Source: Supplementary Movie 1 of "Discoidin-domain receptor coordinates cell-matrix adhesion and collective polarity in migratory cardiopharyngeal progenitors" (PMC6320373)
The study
The authors use live Ciona robusta embryos to examine how receptor tyrosine kinases and surrounding tissues affect the behaviour of cardiopharyngeal progenitors, the trunk ventral cells (TVCs), which travel in pairs called leader and trailer.

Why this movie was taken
It is the control for movies of embryos expressing dominant-negative receptors in the TVCs. Epidermal membranes are red (EfnB1>hCD4::mCherry); B7.5-lineage nuclei, which include TVCs and ATMs, are green (Mesp>H2B::GFP). Single-panel 3D rendering of confocal stacks in Imaris. Spheres are software spots marking tracked TVC nuclei; which is leader or trailer is not labelled. The lines are their tracks, coloured by time from blue/purple (early) to red (late). Scale bar 20 µm. There are 38 frames; the stated step is 3.4 min (about 3.5 min in the methods). The printed clock runs from 0 to 37 s and appears to count frames, not real time. Embryos were mounted at 4.5 h post-fertilisation.

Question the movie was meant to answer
In an unperturbed embryo, how do the tracked TVC nuclei move over time, and how are they positioned relative to each other and to the epidermis?

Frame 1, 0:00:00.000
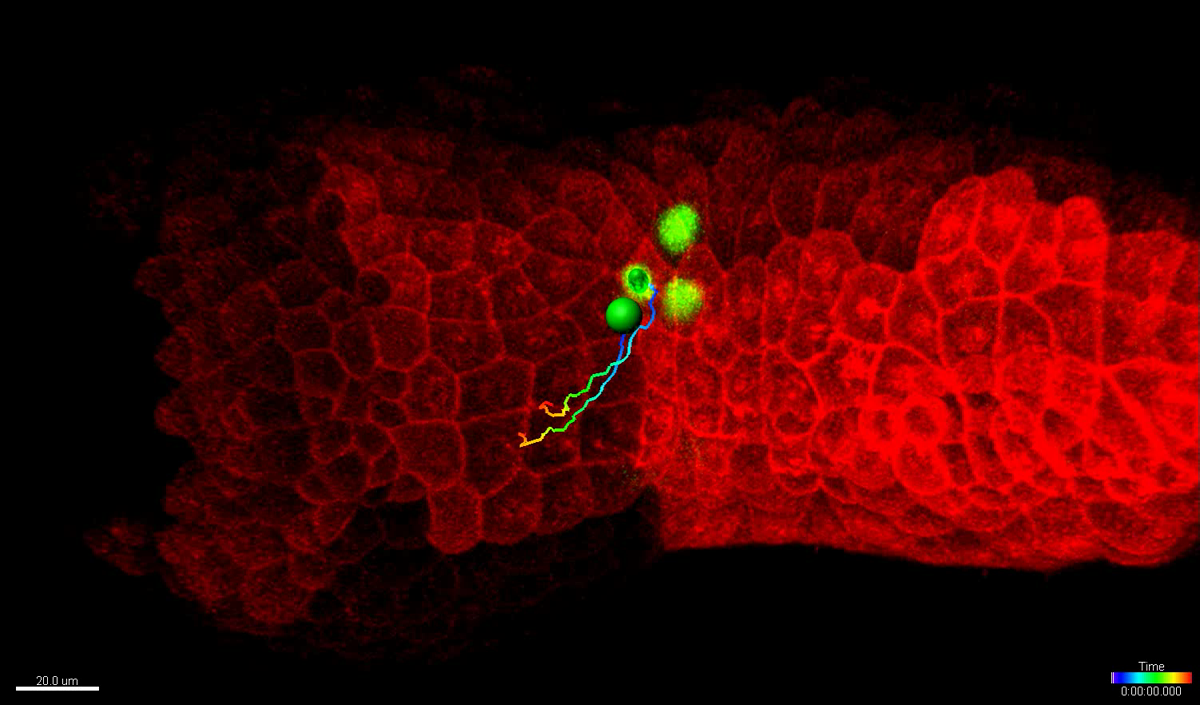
This is a Ciona tailbud embryo, with its trunk to the left and tail to the right, and its heart and pharyngeal muscle progenitors are at the start of their migration. From other work, B7.5 founder cells on each side divide unequally to give small TVCs at the front and larger anterior tail muscle cells (ATMs) behind. FGF–MAPK signalling then turns on Foxf and a migratory programme in the TVCs. Each pair crawls as a polarised leader and trailer between the epidermis and the deeper trunk tissues, so signals and adhesion from these neighbours can guide it.

Here Mesp>H2B::GFP marks four nuclei clustered at the trunk–tail junction. The two tracked TVC nuclei lie on the trunk side, about 9 µm apart, and the two larger, untracked nuclei behind them are probably ATMs. The TVCs have therefore apparently been born but have barely left their sisters. CD4::mCherry outlines a continuous sheet of polygonal epidermal cells, the tissue whose position relative to the TVCs can be followed.

The full tracks, already drawn, show the coming journey: both nuclei will move forward and probably ventrally, by roughly 35–40 µm over about two hours. This unperturbed behaviour is the baseline for testing what receptor tyrosine kinase signalling contributes to direction and to leader–trailer arrangement.

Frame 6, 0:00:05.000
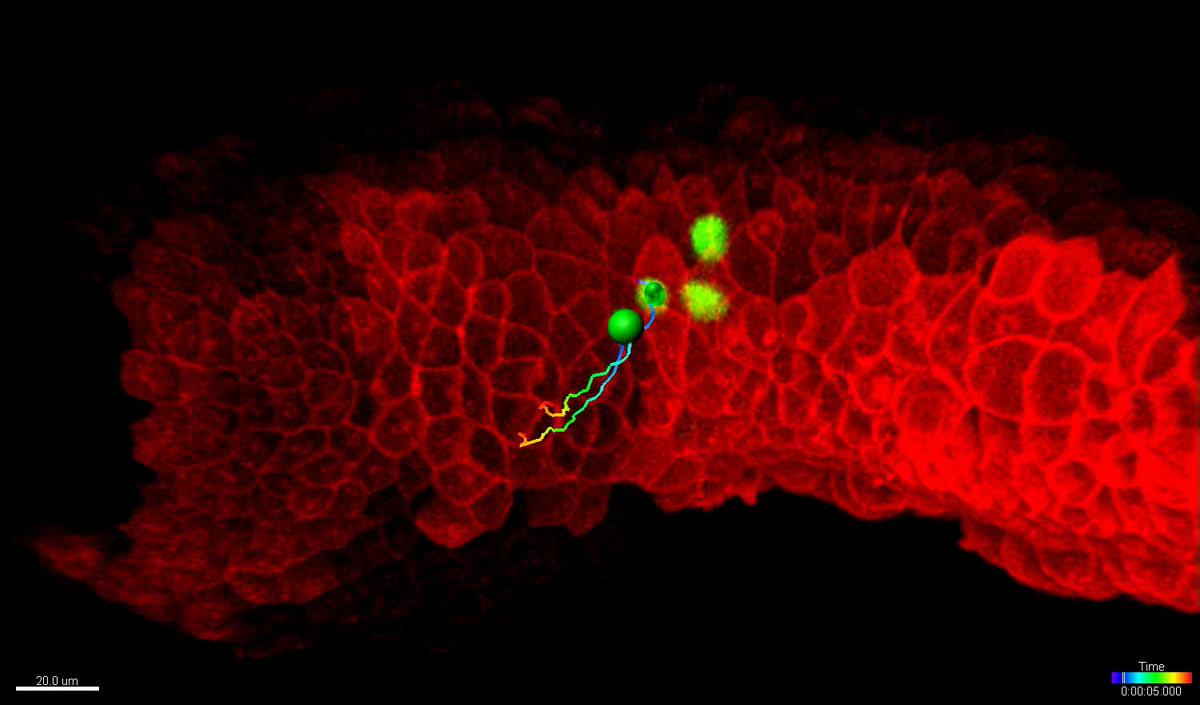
The trunk epidermis has entered a wave of cell division while the TVCs beneath it are only starting to separate from their sisters. Over about 17 minutes, many large polygonal cells beside the future TVC path are replaced by pairs of smaller, rounder ones, so the covering tissue is being re-partitioned just before migration.

The front TVC nucleus shifts about 3 µm along its track, and its distance from the nearer probable ATM grows from roughly 15 to 20 µm in projection. The rear nucleus instead drifts about 5 µm tailward and probably ventrally, keeping almost the same distance from that ATM, so the TVC pair spreads only slightly, to about 10 µm.

Much of the separation comes from the ATMs, which move 5–8 µm tailward as the tail bends and probably extends. The rear TVC may still be attached to the ATMs or simply be carried with the surrounding tissue; nuclear positions alone cannot show adhesion or protrusions. Directed forward migration has not clearly begun.

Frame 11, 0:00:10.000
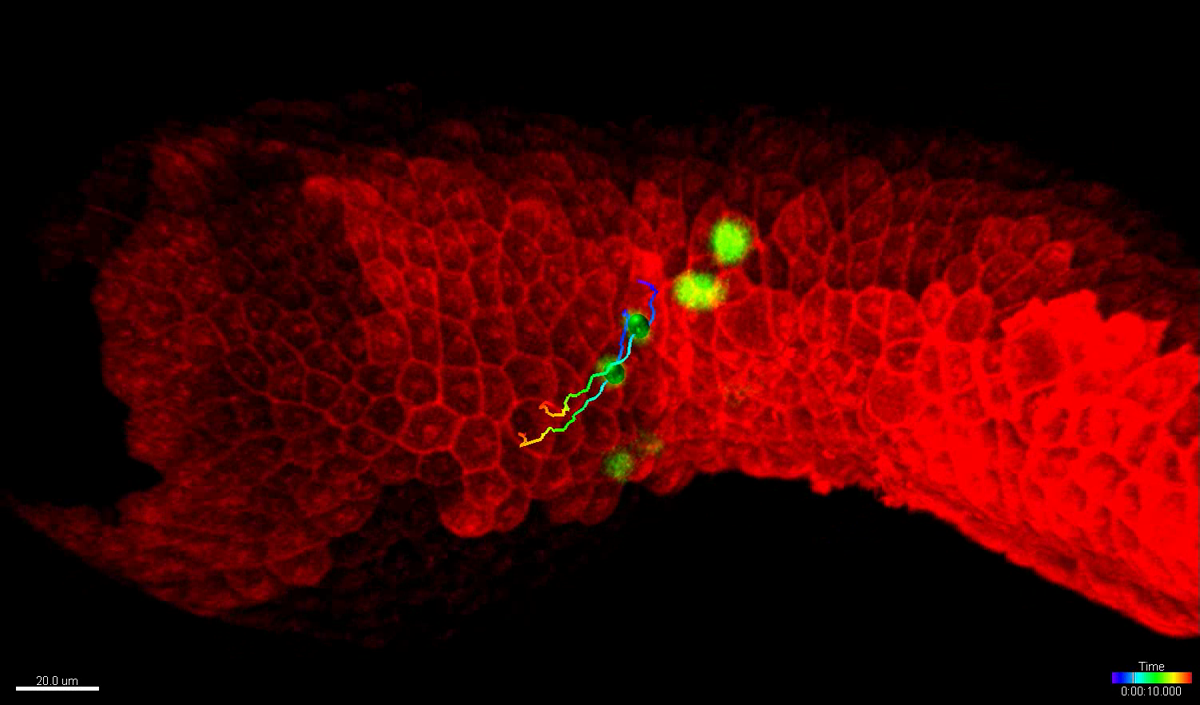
Both TVCs have now begun sustained, directed migration, leaving their probable ATM sisters at the trunk–tail junction. Over about 17 minutes the front nucleus advances roughly 12 µm and the rear 9 µm, mostly ventrally at first, with the rear turning slightly trunkward near the end. The rear TVC's gap from the nearer ATM widens from about 12 to 17 µm, so any earlier attachment has probably loosened. The ATMs do not follow, and the epidermis over the route shifts only a few micrometres, mostly tailward, which favours active crawling over simple transport by bending tissue.

The pair stays together, widening only from about 10 to 13 µm, consistent with a leader and trailer moving as a unit, though their contact is unlabelled.

The epidermal division wave finishes over the trunk and sweeps through the tail, where large cells round up and split into smaller ones. The TVCs therefore start moving beneath a sheet that has just divided; whether the two are linked cannot be told here.

Two faint Mesp>H2B::GFP nuclei appear near the ventral edge, probably contralateral TVCs approaching the midline, although a change in viewing angle could also expose them.

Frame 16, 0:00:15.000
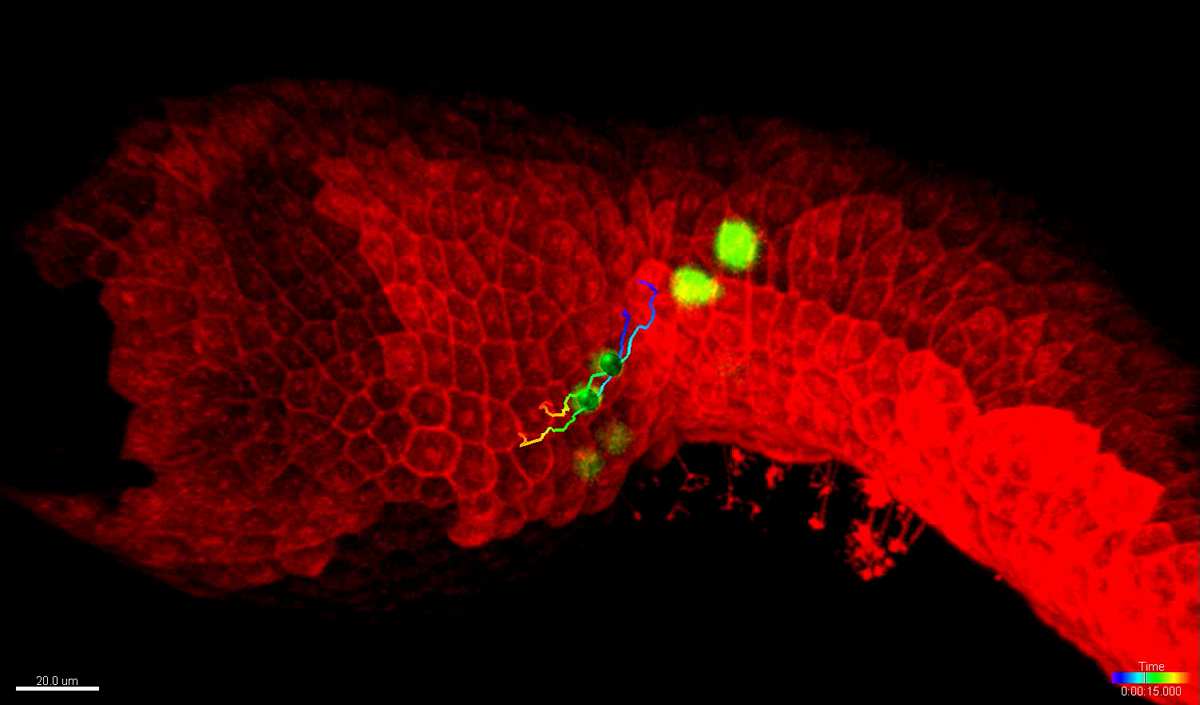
The TVC pair is now migrating steadily, and its course has turned from mainly ventral to forward and ventral. Over about 17 minutes the front nucleus advances roughly 9 µm and the rear 11 µm, so their spacing tightens from about 13 to 10 µm. The rear nucleus ends within about 2–3 µm of where the front one began, as expected if a trailer follows its leader's path, perhaps kept close by adhesion.

The probable ATMs barely move, leaving the rear TVC about 28 µm away. The overlying trunk epidermis itself shifts roughly 3–6 µm, mainly ventrally, so part of the TVCs' ventral movement is shared with it, probably through rolling or bending of the trunk. Their forward movement is mostly their own, about 5 µm beyond the epidermis, and this is the part that favours active crawling. The faint pair also advances and nears the tracked pair in projection, consistent with bilateral convergence, though depth and embryo rotation are unresolved.

The tail bends further, and its ventral epidermis withdraws by several micrometres at the junction. CD4::mCherry-positive threads with beaded tips remain below it, probably membrane tethers drawn from an attached surface, although active protrusions are possible.

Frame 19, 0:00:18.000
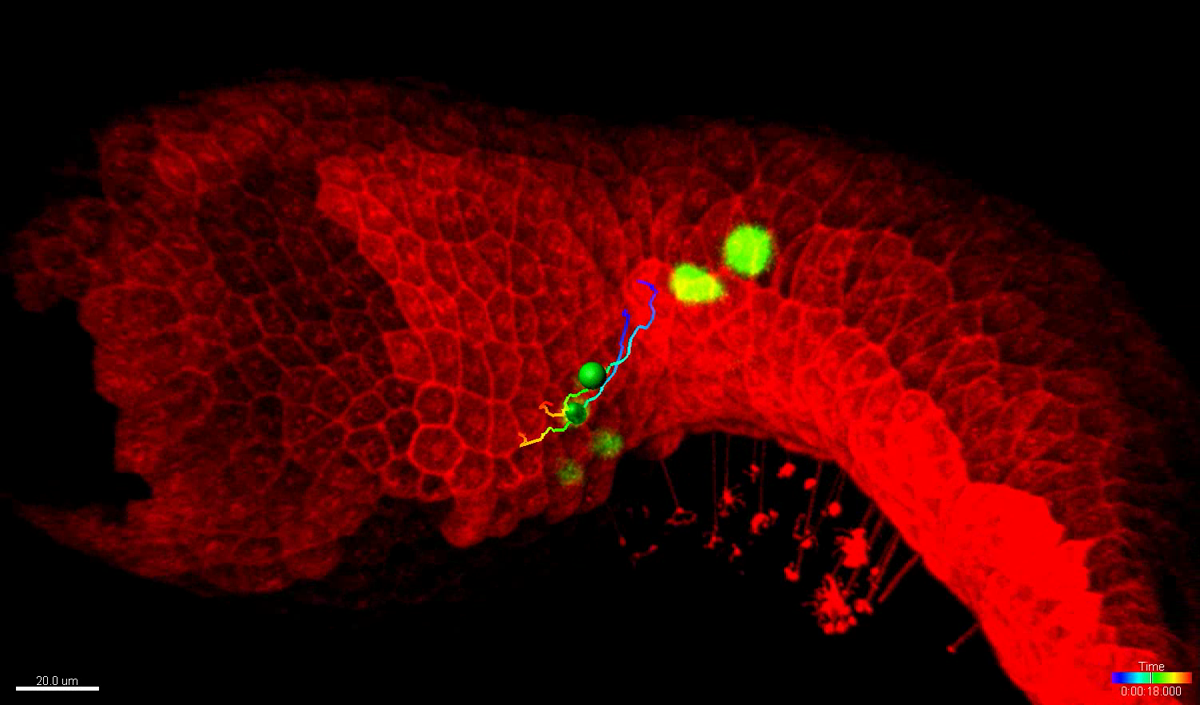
The tracked TVCs keep migrating forward and ventrally, but the trailer no longer closely follows the leader's path. Over about 10 minutes the front nucleus advances steadily by roughly 4 µm. The rear moves about 5 µm and ends about 6 µm dorsal to where the front one began. Over half of its travel falls in one late step, but its H2B::GFP already extends ahead of the tracking spot before that step, so the nucleus itself probably moved more smoothly. Spacing stays near 10 µm while the pair's axis tilts slightly dorsoventrally, so the two probably remain coupled without sharing one path.

Nearby trunk epidermal cells shift by only about 1 µm, which strengthens the case for active crawling beneath them. The contralateral pair also advances by roughly 2–5 µm.

The tail bends further. The nearer ATM stays put while the other shifts about 3 µm tailward, leaving the rear TVC about 34 µm from its nearest sister. The CD4::mCherry threads lengthen and straighten as the ventral tail epidermis separates from their beads, favouring stretched tethers over protrusions. The beads turn together as one rigid array, as if stuck to a single surface against which the embryo is moving.

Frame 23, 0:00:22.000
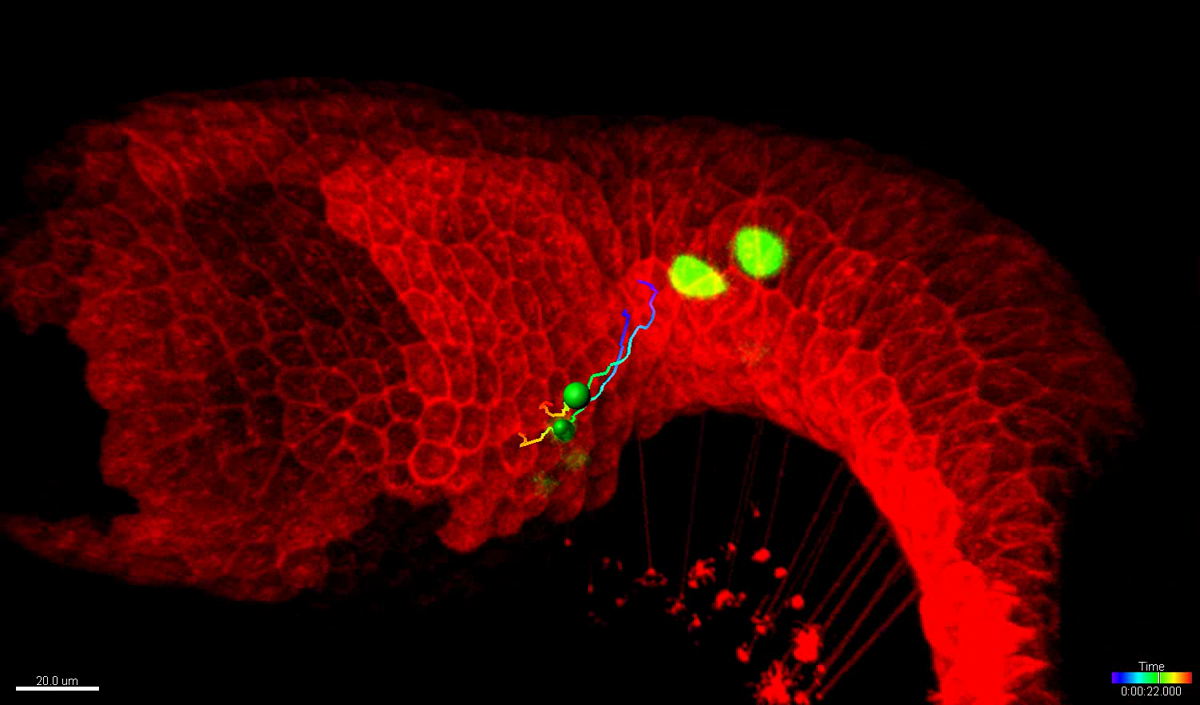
The TVC pair continues to migrate forward and ventrally as a unit whose spacing flexes slightly. Over about 14 minutes the rear nucleus moves roughly 6 µm and the front one about 5 µm. The rear gains a little at first, so spacing shortens from about 10 to 8 µm, and then the front's larger last step restores it to about 9. Two linked cells taking up slack would do this, but so would shape changes or nuclear movement within the cells, and the step differences of about 1 µm are too small to show that the cells take turns. The rear nucleus stays dorsal to the front cell's path.

The nearer ATM hardly moves, leaving the rear TVC about 41 µm from it, and the trunk epidermis over the pair shows only small net shifts. The probable contralateral TVCs advance about 7–9 µm and dim, probably as they become more deeply covered or as the embryo rotates.

The tail now curls sharply, and the CD4::mCherry threads roughly double in length. Their beads shift together while keeping their arrangement, as if stuck to one surface, supporting passive tethers.

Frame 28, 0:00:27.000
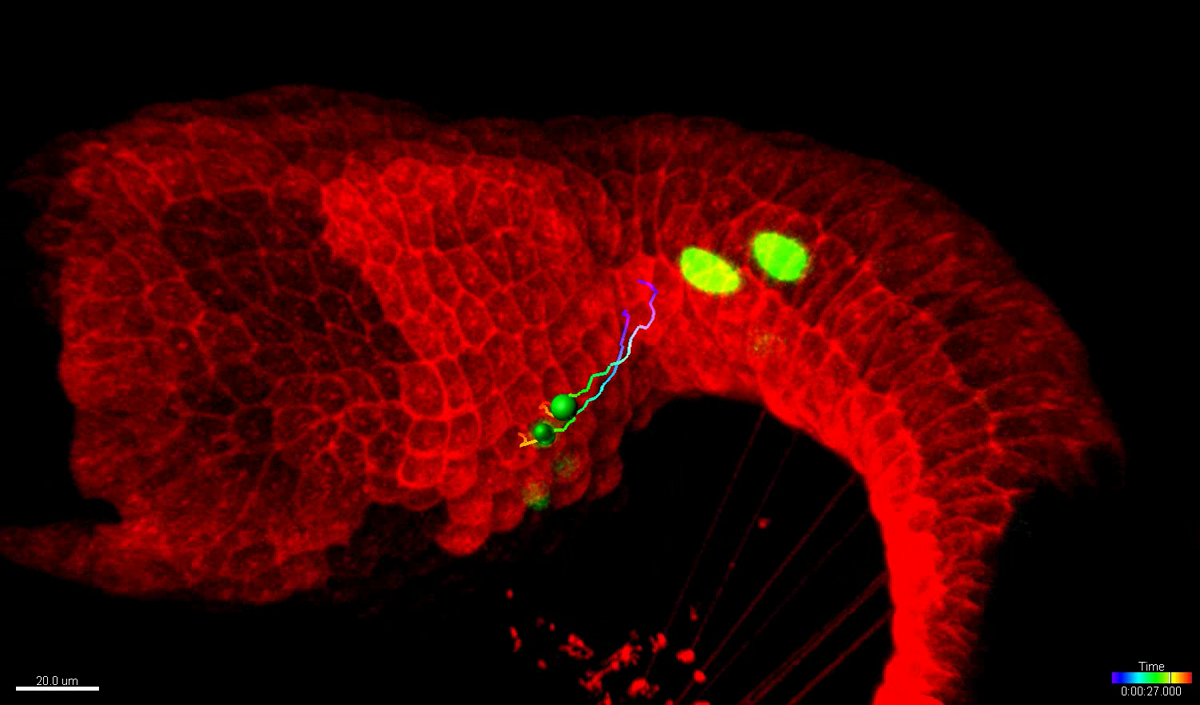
The TVC pair is still moving forward and ventrally, but more slowly: each nucleus advances only 4–5 µm over about 17 minutes, well below its earlier pace. Both first step forward about 2 µm. The rear nucleus then moves ventrally while the front one nearly pauses, closing their spacing from about 9 to 6.5 µm before the front steps away to about 8. In this one episode the trailer probably closes up on a stalled leader, although nuclear movement inside the cells could look the same. The slowdown could mean the cells are nearing their ventral destination or meeting resistance; nuclei alone cannot say which.

The contralateral nuclei advance 3–4 µm, and the front one brightens again, so its earlier dimming was probably caused by depth or viewing angle rather than reporter loss.

The ATMs shift 4–5 µm tailward and their nuclei become more oval, probably as the curling tail elongates, leaving the rear TVC about 49 µm from its nearest sister. The CD4::mCherry threads nearest the trunk disappear, consistent with overstretched tethers thinning or breaking.

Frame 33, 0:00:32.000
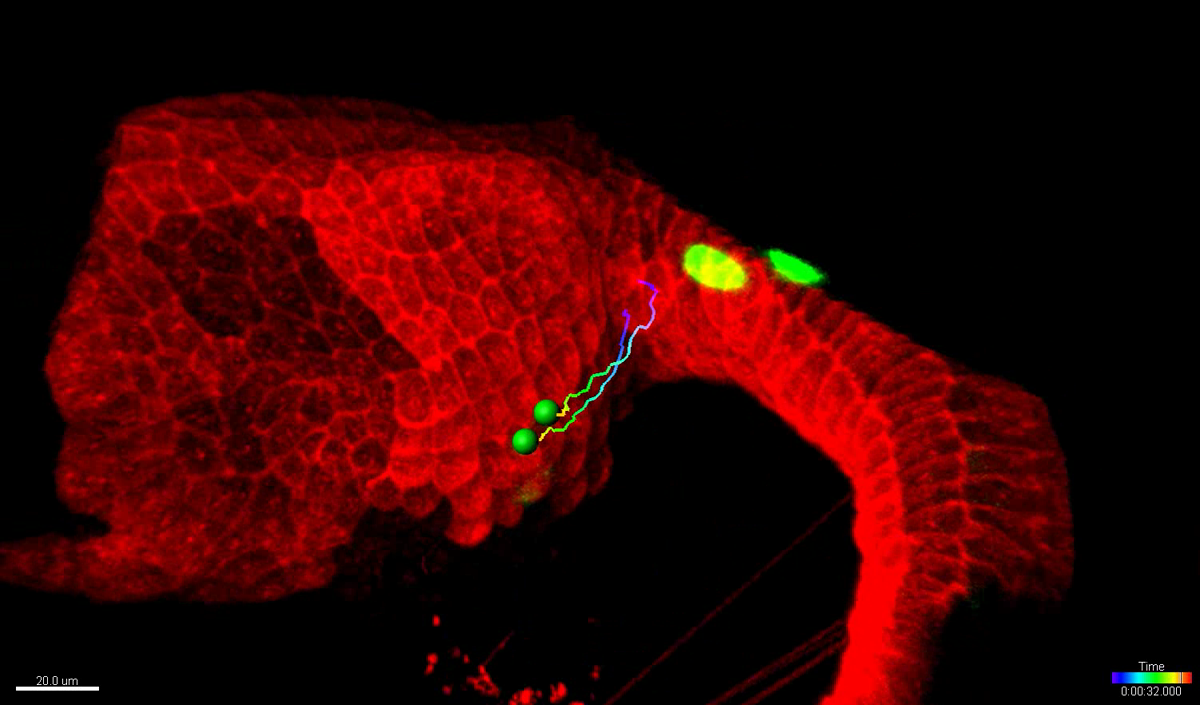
The TVC pair has nearly reached the end of its recorded journey, which now appears as a pause followed by a lurch. For about 10 minutes both nuclei drift only 1–2 µm, mostly ventrally. Then the front one jumps 5–6 µm forward and the rear about 3 µm. In the last step the front slips back about 2 µm while the rear inches on, so spacing opens to about 11 µm and recovers to about 9. The front-to-rear order is preserved.

Not all of this is crawling: the trunk and the epidermis over the pair shift about 2 µm forward in the same step as the jump, so roughly 3 µm of the front's advance and 1 µm of the rear's are left for the cells themselves. From the jump onward the tracking spots hide the H2B::GFP nuclei, so its exact size cannot be checked. The rear contralateral nucleus fades, probably with depth or viewing angle.

The tail curls closer to the trunk and probably rolls, exposing aligned rows of elongated epidermal cells. The rear ATM's sudden flattening is probably clipping at the imaged volume's edge, not a nuclear shape change. More CD4::mCherry threads are lost.

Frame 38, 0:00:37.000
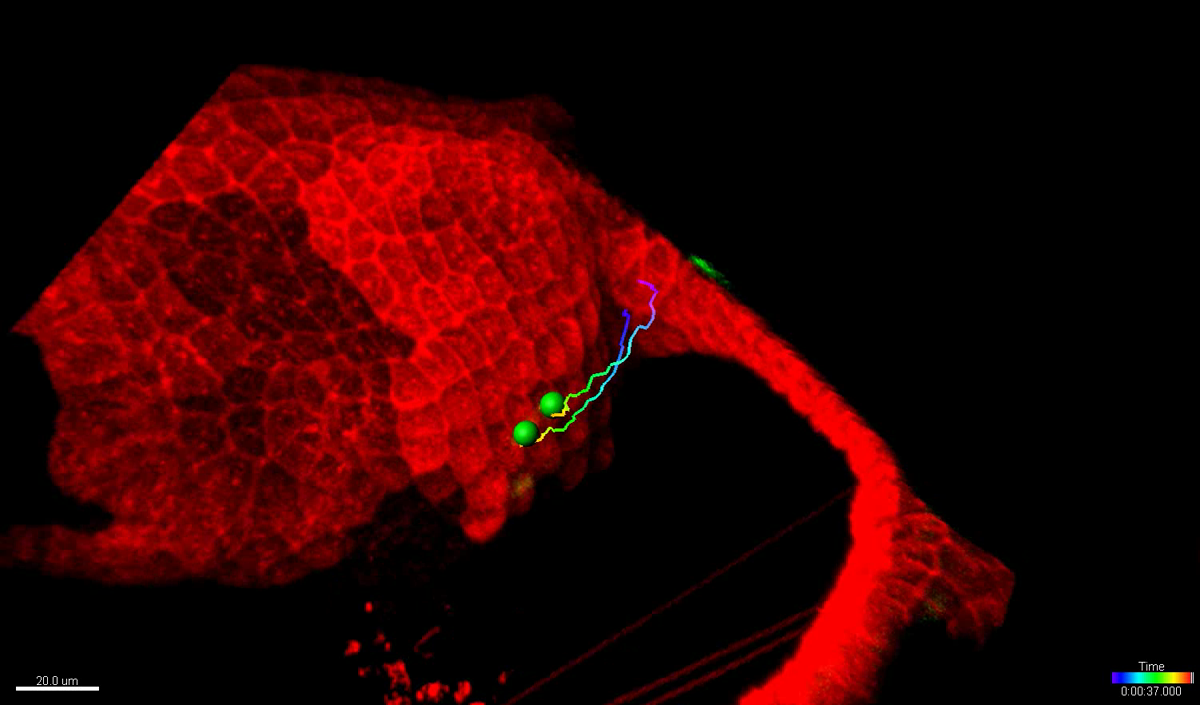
The TVC pair makes little visible progress while the embryo turns around it. Over about 17 minutes both nuclei edge forward 1–2 µm, then slip back, ending roughly 2 µm dorsal to where they began, with the rear also slightly tailward. The trunk epidermis over them moves farther, about 5 µm dorsally, so the trunk is probably rolling and carrying the deeper TVCs less than its surface. Their slip is therefore no sign of retreat, and a little continued ventral movement within the trunk cannot be excluded. A probable contralateral TVC nucleus lies about 13 µm away in projection, but depth leaves midline contact unproven.

Spacing stays near 9 µm and the front-to-rear order is kept, with the front cell more ventral. Overall, each nucleus ends about 36–37 µm from its start after roughly two hours, within the area covered by trunk epidermis. This coordinated travel with a stable order is the control behaviour.

The remaining ATM nucleus shrinks to a sliver as the tail thins against a straight edge of the imaged volume: the embryo is rolling or drifting out of it, not losing tissue. That edge turns steadily against the trunk, in the same sense as the beads, so the view follows the trunk. The beads' large shift therefore fits deposits stuck to a fixed surface, with some CD4::mCherry threads still stretched between them and the tail.

